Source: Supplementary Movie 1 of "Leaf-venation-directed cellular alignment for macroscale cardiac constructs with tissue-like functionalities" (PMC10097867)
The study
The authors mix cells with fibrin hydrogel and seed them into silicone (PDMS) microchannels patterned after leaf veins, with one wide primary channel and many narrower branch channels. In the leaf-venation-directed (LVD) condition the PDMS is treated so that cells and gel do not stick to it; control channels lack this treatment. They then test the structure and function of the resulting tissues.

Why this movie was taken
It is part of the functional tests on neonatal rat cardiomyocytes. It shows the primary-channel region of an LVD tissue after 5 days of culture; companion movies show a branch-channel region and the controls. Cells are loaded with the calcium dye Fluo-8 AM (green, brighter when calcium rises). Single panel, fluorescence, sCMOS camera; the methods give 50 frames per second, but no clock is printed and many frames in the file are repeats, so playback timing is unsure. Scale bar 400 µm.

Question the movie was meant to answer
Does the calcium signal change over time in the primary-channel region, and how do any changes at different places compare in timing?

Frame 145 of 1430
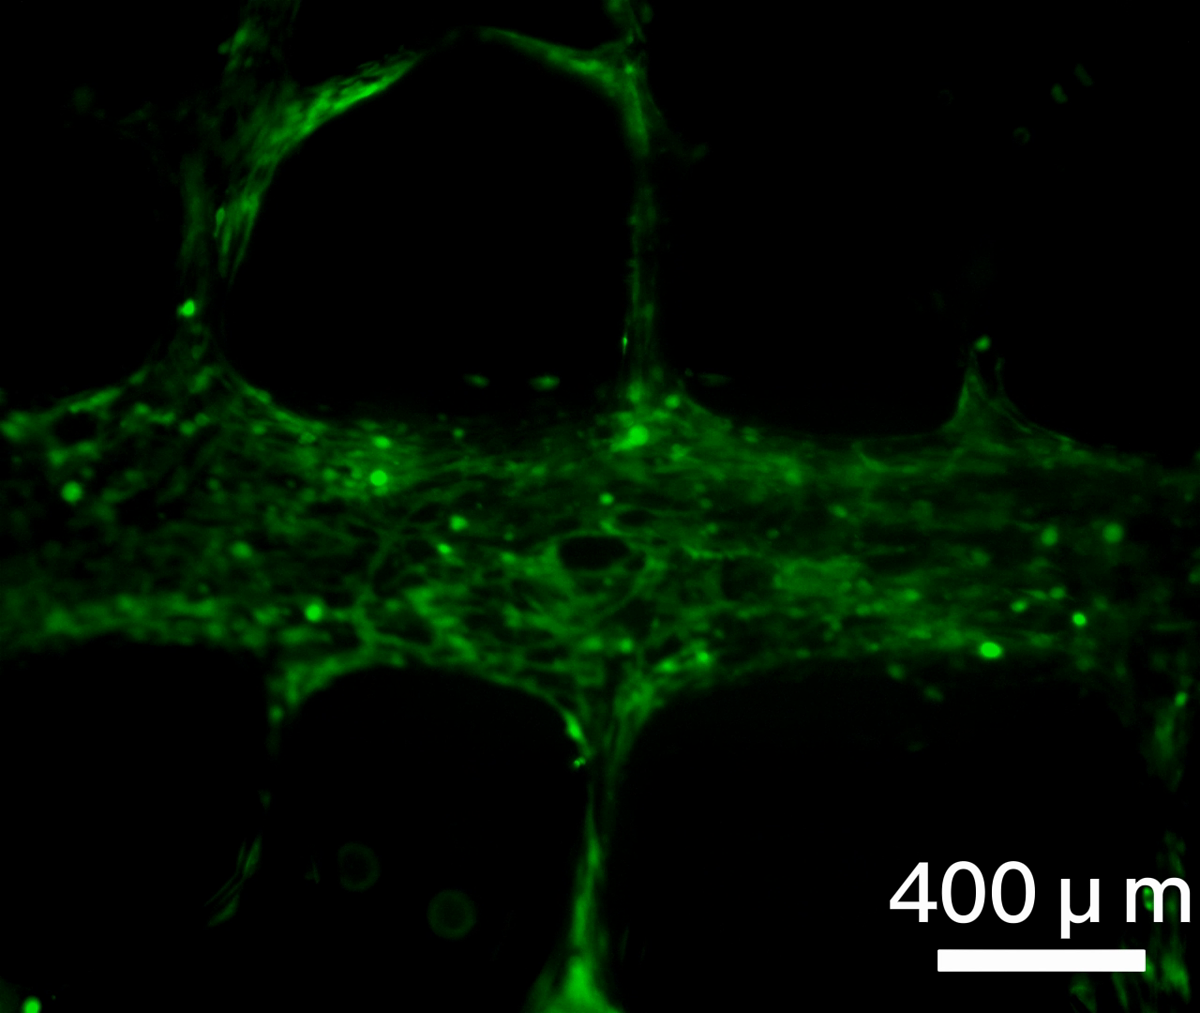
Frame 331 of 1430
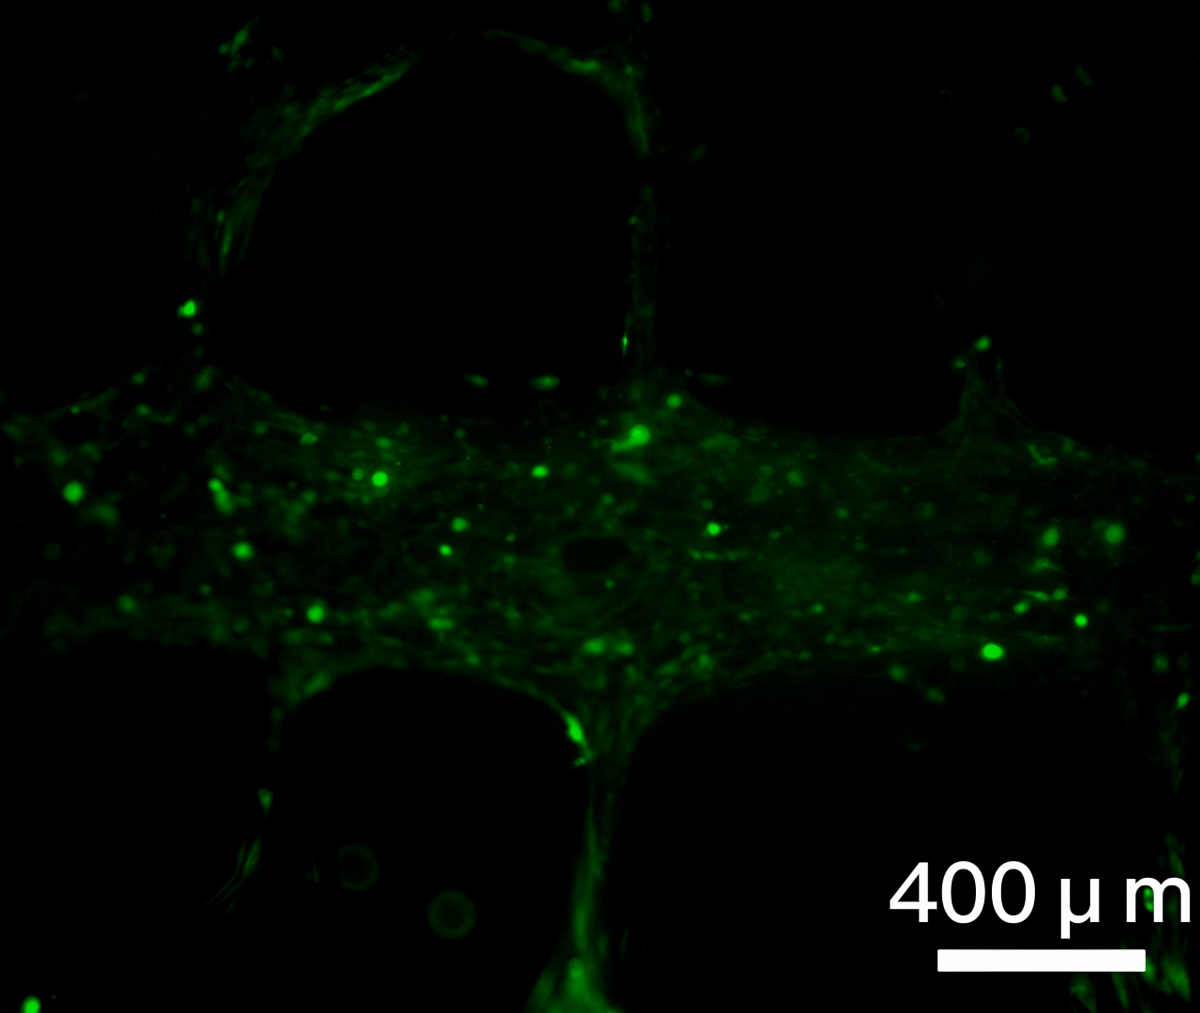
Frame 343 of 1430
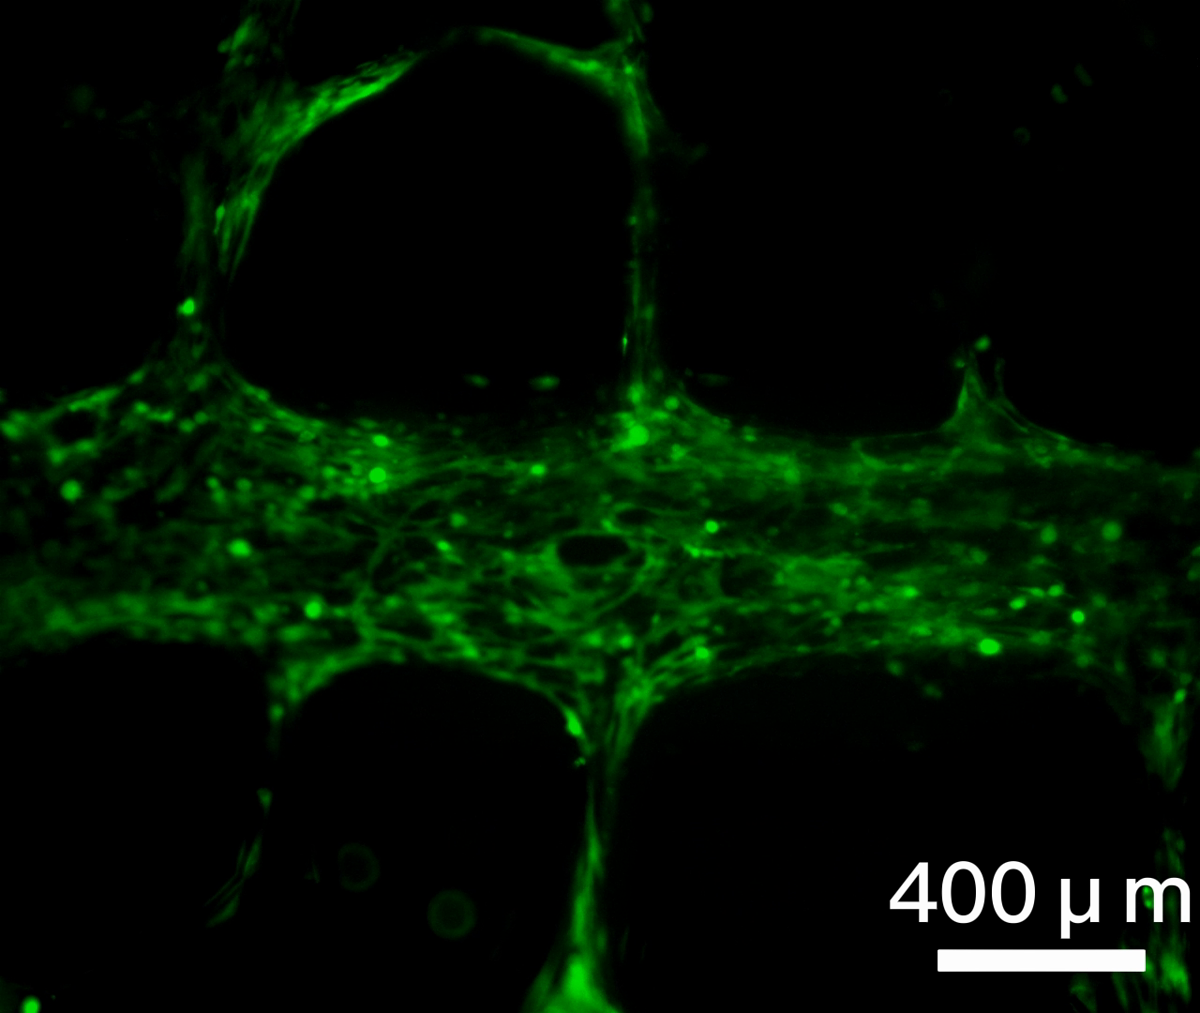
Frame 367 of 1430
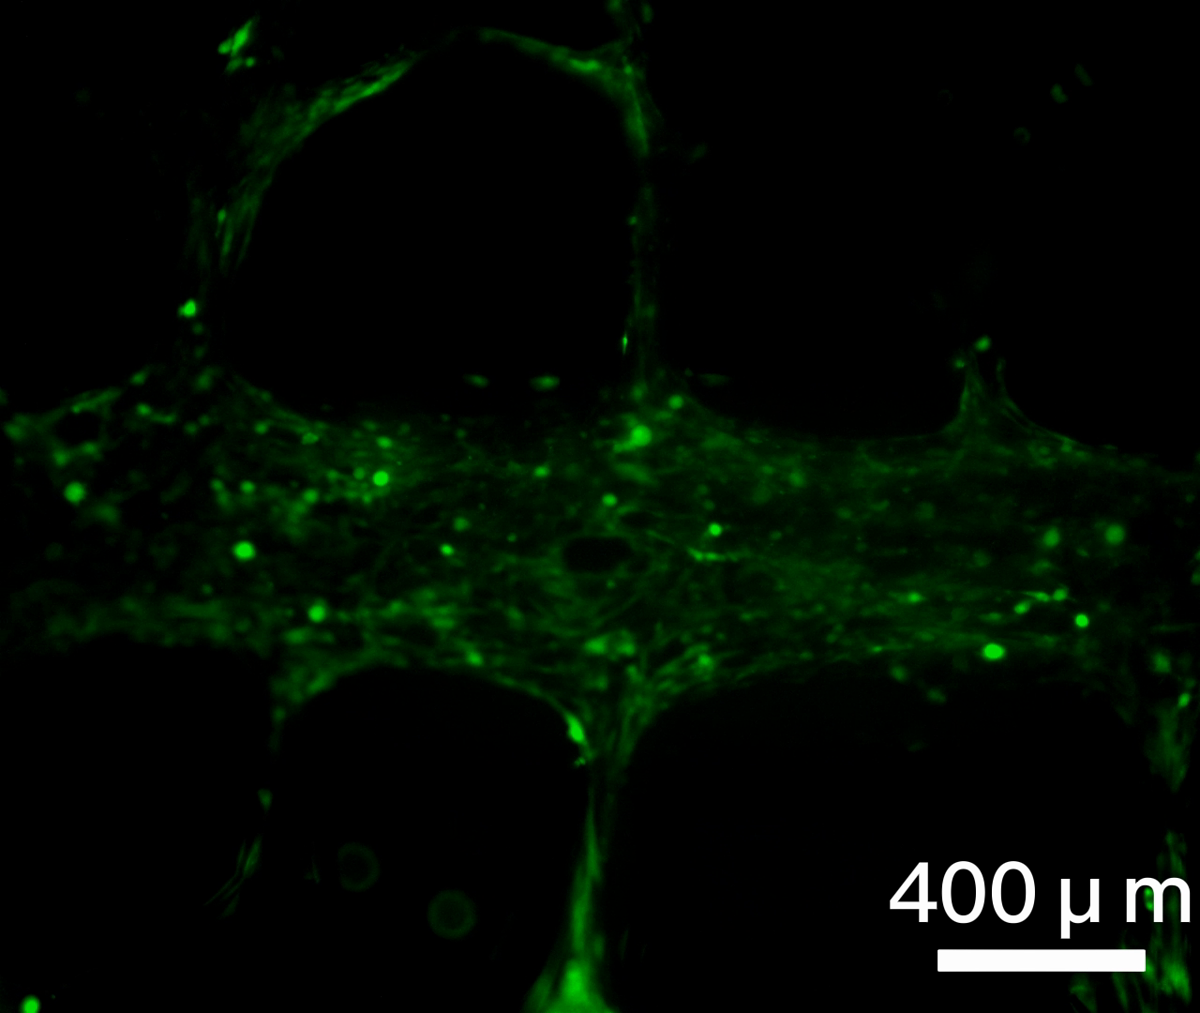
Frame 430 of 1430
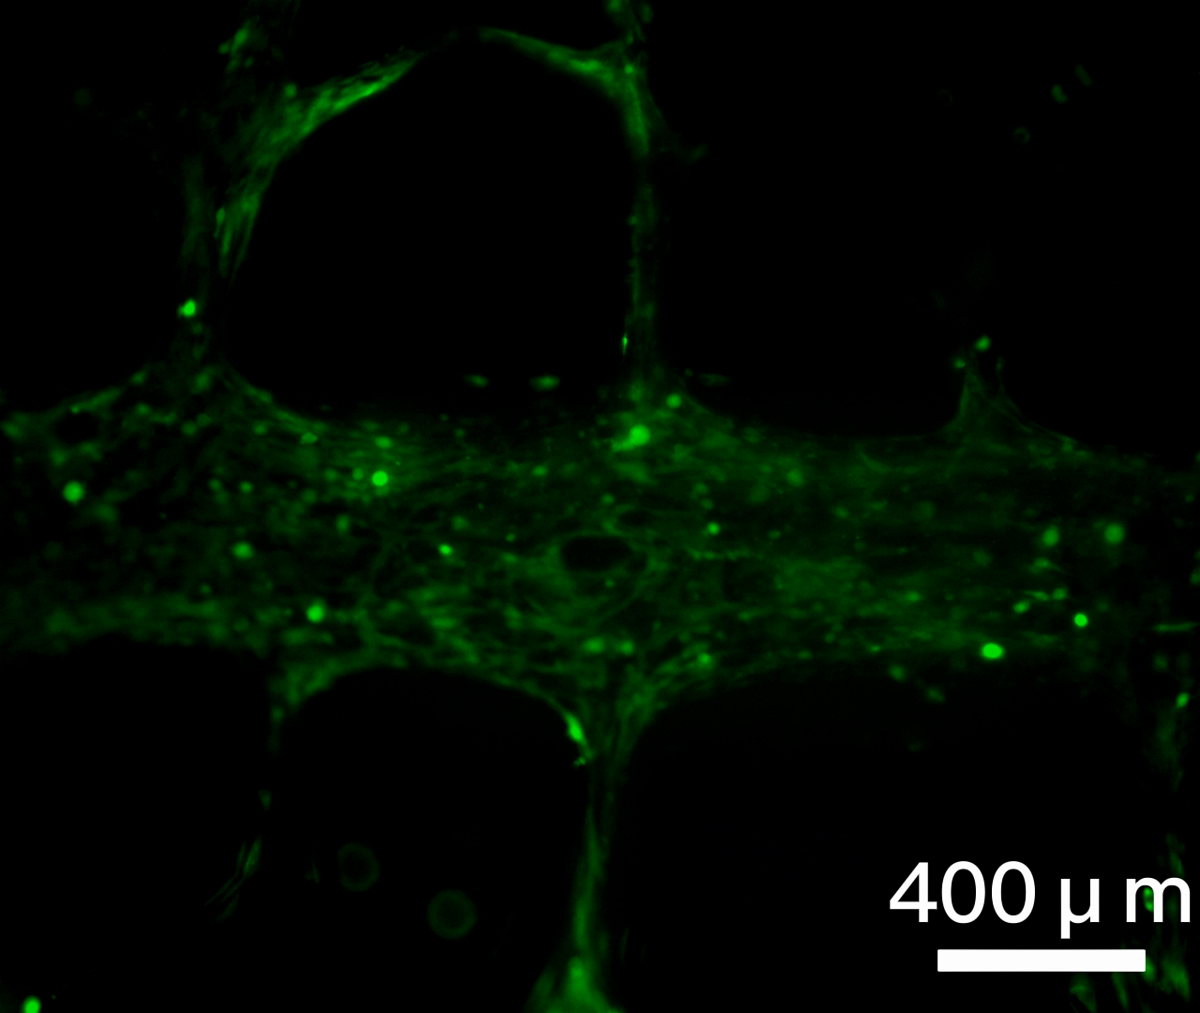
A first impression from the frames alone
A pause follows the fast run and later intervals tend to shorten, resembling overdrive suppression of the slower pacemaker. Onsets listed in the notes (145, 217, 265, 337, 430, 601, 760, 910, 1066, 1216, 1360) give intervals of about 72, 48, 72, 93, 171, 159, 150, 156, 150 and 144 frames. The run speeds up and then slows. The first interval after it is the longest, and the next ones drift down. Established: driving a pacemaker faster than its own rate can suppress it for a time, partly through greater Na/K pump current, and automatic foci often warm up and cool down. Inference: the arch focus is automatic or triggered, and its run briefly suppressed the slower focus. The drift covers only about four distinct images, with an error of about one image per onset, in one run.

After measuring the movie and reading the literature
Slightly long gap after a fast run
After four early heartbeats, the next beat of this lab-grown rat heart tissue came about a tenth late, but one small delay in one 8-second recording does not show that the slower pacemaker had been suppressed.

The claim rests on one run and one pause in one movie, and the tests that would decide it (pacing, longer runs, pump block, a view of the slow focus) cannot be done here. The only other testable event, a couplet in Movie 2, shows no pause (0 of 1).

The tissue beats about every 0.9 s, fires four early beats, then returns to its slow rhythm. The question is whether the first gap is long because the fast focus suppressed the slow one.

The clock holds up reasonably. There are 200 distinct images in a regular repeat pattern shared with Movies 2 and 3, and Fig. 4c plots the same beats at about 24 images per second. Raw timestamps are not available.

Fitted intervals are 22.0 images before the run, 10.0, 7.1, 10.0 and 13.2 within it, 24.2 after it, then 22.2, 20.5, 21.7, 21.6 and 19.7. The long gap is real within about 0.3 image. It is 10% longer than the interval before the run, which the first reader lacked, and it is the longest of seven non-run intervals: p = 0.019 by a post hoc prediction test, but 1 in 7 by rank. The second interval after the run already matches the one before it. The later shortening is not significant without the pause (p = 0.14 to 0.28), and its last value undershoots the pre-run interval.

The run enters from another direction. The lower stem lags the arch top by 0.38 to 0.62 image in 4 of 4 run beats and by at most 0.14 in 7 of 7 others. A change of origin alters a measured gap without altering any pacemaker: the pause is 24.4 images at the arch top and 24.0 at the stem. That covers only 0.4 of the excess. The rest could be travel to a focus outside the field, jitter, or suppression. The return also falls near three ordinary cycles after the last beat before the run, as a protected focus would give, but a random phase would land that near about 7% of the time.

The control movies contain no runs by a detector that finds the run in Movie 1, so they say nothing either way.

The paper plots the run and gap in Fig. 4c, and an earlier version appears in the peer review file, without comment on them in the passages read. Rat monolayers on PDMS already show shifting sites and pauses between bursts, and longer recovery after rapid pacing is established.

Verdict: seen, one small long return cycle after a run from another site. Untested, its cause. Resetting, protection or jitter is enough; suppression remains possible, and nothing here bears on the Na/K pump.

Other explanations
1. Overdrive suppression: about 20%. For: faster run, then the longest interval (+10 to 14%). Against: only four extra beats in about 1.7 s; the next interval already equals the pre-run one; no significant drift without the pause; no pause after the Movie 2 couplet (0 of 1). The Na/K pump is untested.
2. Reset with conduction delay: compatible. A smaller excess nearer the slow focus is expected; a 0.4 image difference is seen, too small alone.
3. Protected (parasystolic) slow focus: compatible; one coincidence of timing.
4. Random or slow modulation of one rate: compatible; rank chance 1 in 7; Movie 2 intervals have SD about 5 images.
5. Playback or repeat-frame artefact: about 3%. Regular repeats and Fig. 4c speak against it; raw timestamps are not available.
6. Local re-entry as source of the run: cannot be settled at about 24 images/s and does not decide the pause.

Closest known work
Nearest: PMC4452796 (opened), neonatal rat cardiomyocyte monolayers on PDMS: several activation sites, variable intervals, occasional pauses between bursts of faster beats. Same cells, PDMS and calcium imaging. Differs: pauses over 3 s, monolayer, and no single return cycle analysed in the passages read. Left as new here: only one 10% long return cycle after a four-beat run from another site in a vein-patterned tissue.
PMC4332283 (opened): guinea pig ventricle, recovery cycle ratio increased 25% with rapid pacing; controlled pacing, intact heart, replicates.
PMC12900431 (opened): phase resetting and modulated parasystole, hiPSC-CM spheroids, with conduction delay; gives the alternative, different tissue.
PMC8178324 (opened): cluster rates that do not follow overdrive suppression; different measure.
PMC5644204 (opened): rat monolayer origins and tachyarrhythmia; no return-cycle test in the passages read.
PMC21500: not open to me, a lead only.

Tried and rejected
Whole-image onset counting (one-image error). Playback artefact: repeat pattern is regular and the same in Movies 2 and 3. Measurement noise: too small to remove the pause. Change of origin as the whole cause: explains 0.4 of 2 to 3 images. First-image fractions and pattern correlations as a test of origin: confounded by exposure phase, with beats 20 and 149 reading the other way (arch ahead of stem); replaced by regional onset fits, which separate 4 of 4 from 7 of 7. Control movies: no runs, nothing to compare.

